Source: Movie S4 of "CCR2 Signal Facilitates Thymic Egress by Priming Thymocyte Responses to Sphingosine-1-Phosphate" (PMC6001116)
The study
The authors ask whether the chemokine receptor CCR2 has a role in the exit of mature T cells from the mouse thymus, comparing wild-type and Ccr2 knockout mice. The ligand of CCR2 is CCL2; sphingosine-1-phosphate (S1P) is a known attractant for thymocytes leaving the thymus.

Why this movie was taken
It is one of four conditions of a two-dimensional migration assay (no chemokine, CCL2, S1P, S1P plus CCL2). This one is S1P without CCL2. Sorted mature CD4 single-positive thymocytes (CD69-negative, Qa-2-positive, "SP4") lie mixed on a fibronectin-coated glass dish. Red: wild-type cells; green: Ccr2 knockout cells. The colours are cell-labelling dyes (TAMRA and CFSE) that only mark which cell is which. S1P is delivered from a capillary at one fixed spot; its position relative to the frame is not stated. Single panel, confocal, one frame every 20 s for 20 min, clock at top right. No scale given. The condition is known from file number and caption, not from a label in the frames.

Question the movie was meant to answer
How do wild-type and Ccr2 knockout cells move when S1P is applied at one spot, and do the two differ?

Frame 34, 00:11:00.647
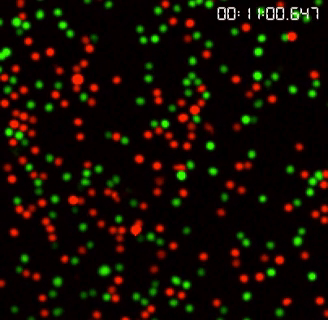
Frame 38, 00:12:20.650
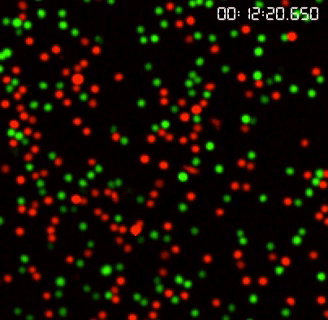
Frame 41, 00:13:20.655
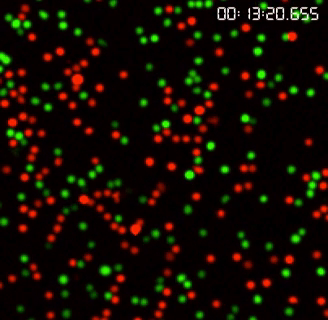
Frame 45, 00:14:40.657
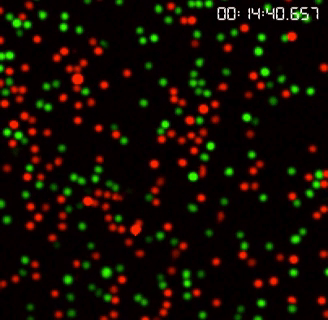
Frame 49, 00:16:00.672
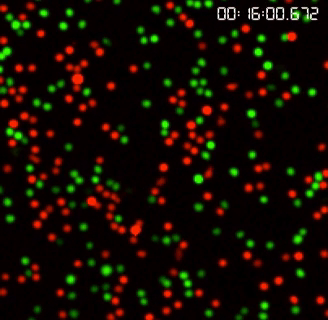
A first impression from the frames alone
Two distant, long-held large cells of opposite genotype start travelling within the same minute. The bright knockout stays nearly fixed until about frame 38, jumps roughly half a diameter by frame 40, and then keeps travelling. The large wild-type object also hardly moves for the first 10 min, creeps from about frame 33, makes a similar jump between frames 38 and 40, and then keeps travelling in step. They are many cell diameters apart and not in contact. The notes suggested that the squeezing wild-type cell freed the knockout, but that cannot explain the distant release. A field-wide change, such as a gust from the capillary or a rise in S1P that loosens integrin grip, may have freed both. Coincidence is possible with only two cells, and the earlier creep of the wild-type object argues against a perfectly sharp trigger.

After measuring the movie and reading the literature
Two cells break loose together by chance
Two large cells far apart began travelling about a minute apart and lurched in the same 40 seconds, but such starts were scattered through the whole film and only 7 of 190 tracked cells lurched then, so no common trigger is needed.

Two large, distant thymocytes of opposite genotype seemed to be held for ten minutes and then freed together. Was something acting on the whole dish?

No bead, pressure or adhesion record exists, so the cause of a release cannot be tested here; its timing can.

The pixels bear out half of the description. The knockout cell is truly held: it wanders under 3 px for 31 frames, then travels right from frame 35 (34-36). The wild-type object starts near frame 32 (29.5-34). Both make one of their two largest moves between frames 38 and 40. But the wild-type object, a large cell with an attached partner, was never quiet: it roamed a 49 px path by frame 33. One held cell and one dawdling doublet began rightward travel about a minute apart.

A common trigger should touch other cells. Of 190 long tracks, 7 have one of their two largest moves at 38->40, exactly the usual share. Of 48 held-to-mobile releases, 7 fall in frames 36-40, with 5.9 expected, and there is no clustering (p = 0.69). Rightward velocity does not jump in either genotype. Five other bright objects stay put, one leaves later and one had left earlier. With releases this common, a pair within three frames is unremarkable (0.16 for a given pair, 0.87 among five objects). None of the three other dish movies shows clustered releases.

Several things limit this. Twelve synchronous releases would always be detected, but eight only in 30% of runs and four never. The unmoved objects may be too firmly stuck to respond. And the field is not perfectly steady: the upward component of wild-type motion fades over the first ten minutes, with a high y step at 40->41 (z = 3.8). That is in the wrong direction and too late for the lurch, but I keep 7% for a weak field-wide cause.

The knockout's release may be local. An elongated wild-type cell pressed against it, crossed to its front at frames 34-35 as it began to move, and stayed close to frame 57. That is one case, and drift would look similar. Across cells, a front neighbour at release is found in 15 of 48, against 22% of held controls (p = 0.15); S5 leans the same way, S3 shows nothing and S2 the reverse.

The source paper pools velocity and displacement in Figure 4 and shows no onsets or contacts. Unsynchronised grip and release is described for naive T cells on ICAM-1 (PMC10562802), and stop-and-go for T cells (PMC5747518); crawling Dictyostelium drag beads (PMC6364505).

Verdict: the paired lurch is real in two objects; the shared cause is not supported. Interest is low.

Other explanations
1. Field-wide trigger (gust or S1P rise), about 7%. For: 2 of 2 chosen objects lurch together; slow field-wide turn in WT y velocity and a high y step at 40->41. Against: 7 of 190 tracks lurch at 38->40, no release cluster, no x pulse. Fewer than about 8 freed cells would be missed.
2. Local contact freed the KO (may coexist with chance timing), about 25%. For: an elongated WT cell crosses the KO; its x offset is -10.6 (frame 30), -4.1 (33), +1.6 (35), +8.6 px (38), at the KO's onset, then it stays about 9-12.5 px away to frame 57 (images). Against: 1 case; towing, pushing off and shared drift are not separable. At release 34 of 48 cells have a neighbour within 11 px and 15 of 48 have one in front, against 62% and 22% of 107 never-released held tracks (front p = 0.15). S5: 9 of 27 front against 17% (p = 0.07). S3: 5 of 28 against 14% (p = 0.60). S2: 0 of 7 against 29% (p = 0.035, opposite sense). An earlier velocity test was equally inconsistent. For the WT object, its partner reached the front by about frame 23, some 9 frames before travel.
3. Stage drift, splice or focus jump, under 1%.
4. Tracking error in the two objects, under 2%.
5. Passive rolling in a current versus active crawling once loose: not separable without beads; does not change the timing result.

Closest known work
Nearest: PMC10562802 (opened at passages): naive T cells on ICAM-1 alternate between adherent and non-adherent states one by one, and mild flow washes away those that let go. Same: unsynchronised gain and loss of grip, cells carried once loose. Differs: ICAM-1, naive T cells, adhesion seen directly by interference microscopy; here adhesion is inferred.
PMC5747518 (opened at passages): spontaneous pauses of T cells coincide with Orai1 calcium signals. Same: cell-intrinsic stop and go. Differs: no S1P, no fibronectin dish.
PMC6364505 (opened at passages): crawling Dictyostelium drag beads that were stationary until touched. Same in form as rival 2. Differs: amoebae and beads, not two lymphocytes.
PMC6001116 (source, opened): pooled velocity and displacement.
Left as new: nothing in the timing; only one possible lymphocyte-tows-lymphocyte event, unproven.

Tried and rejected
First-pass red tracks contained green cells (R/G of 0.22 inside green cells), so red statistics in checks and the red neighbours in a check that coincide with green are contaminated; tracking was repeated with subtraction. Rejected: x-velocity pulse at frames 38-40; clustering of releases with two hold lengths; shared lurch across 190 tracks; general front-neighbour rule (weak in S4 and S5, absent in S3, reversed in S2). S5 has excess common-mode x variation (SD of frame mean 0.27 against SE 0.12), so the measure can register it; S4 does not in x (0.104 against 0.105) but WT y does (0.157 against 0.092), mostly a slow trend. A check stopped partway; its printed values stand and the rest was rerun in a check.

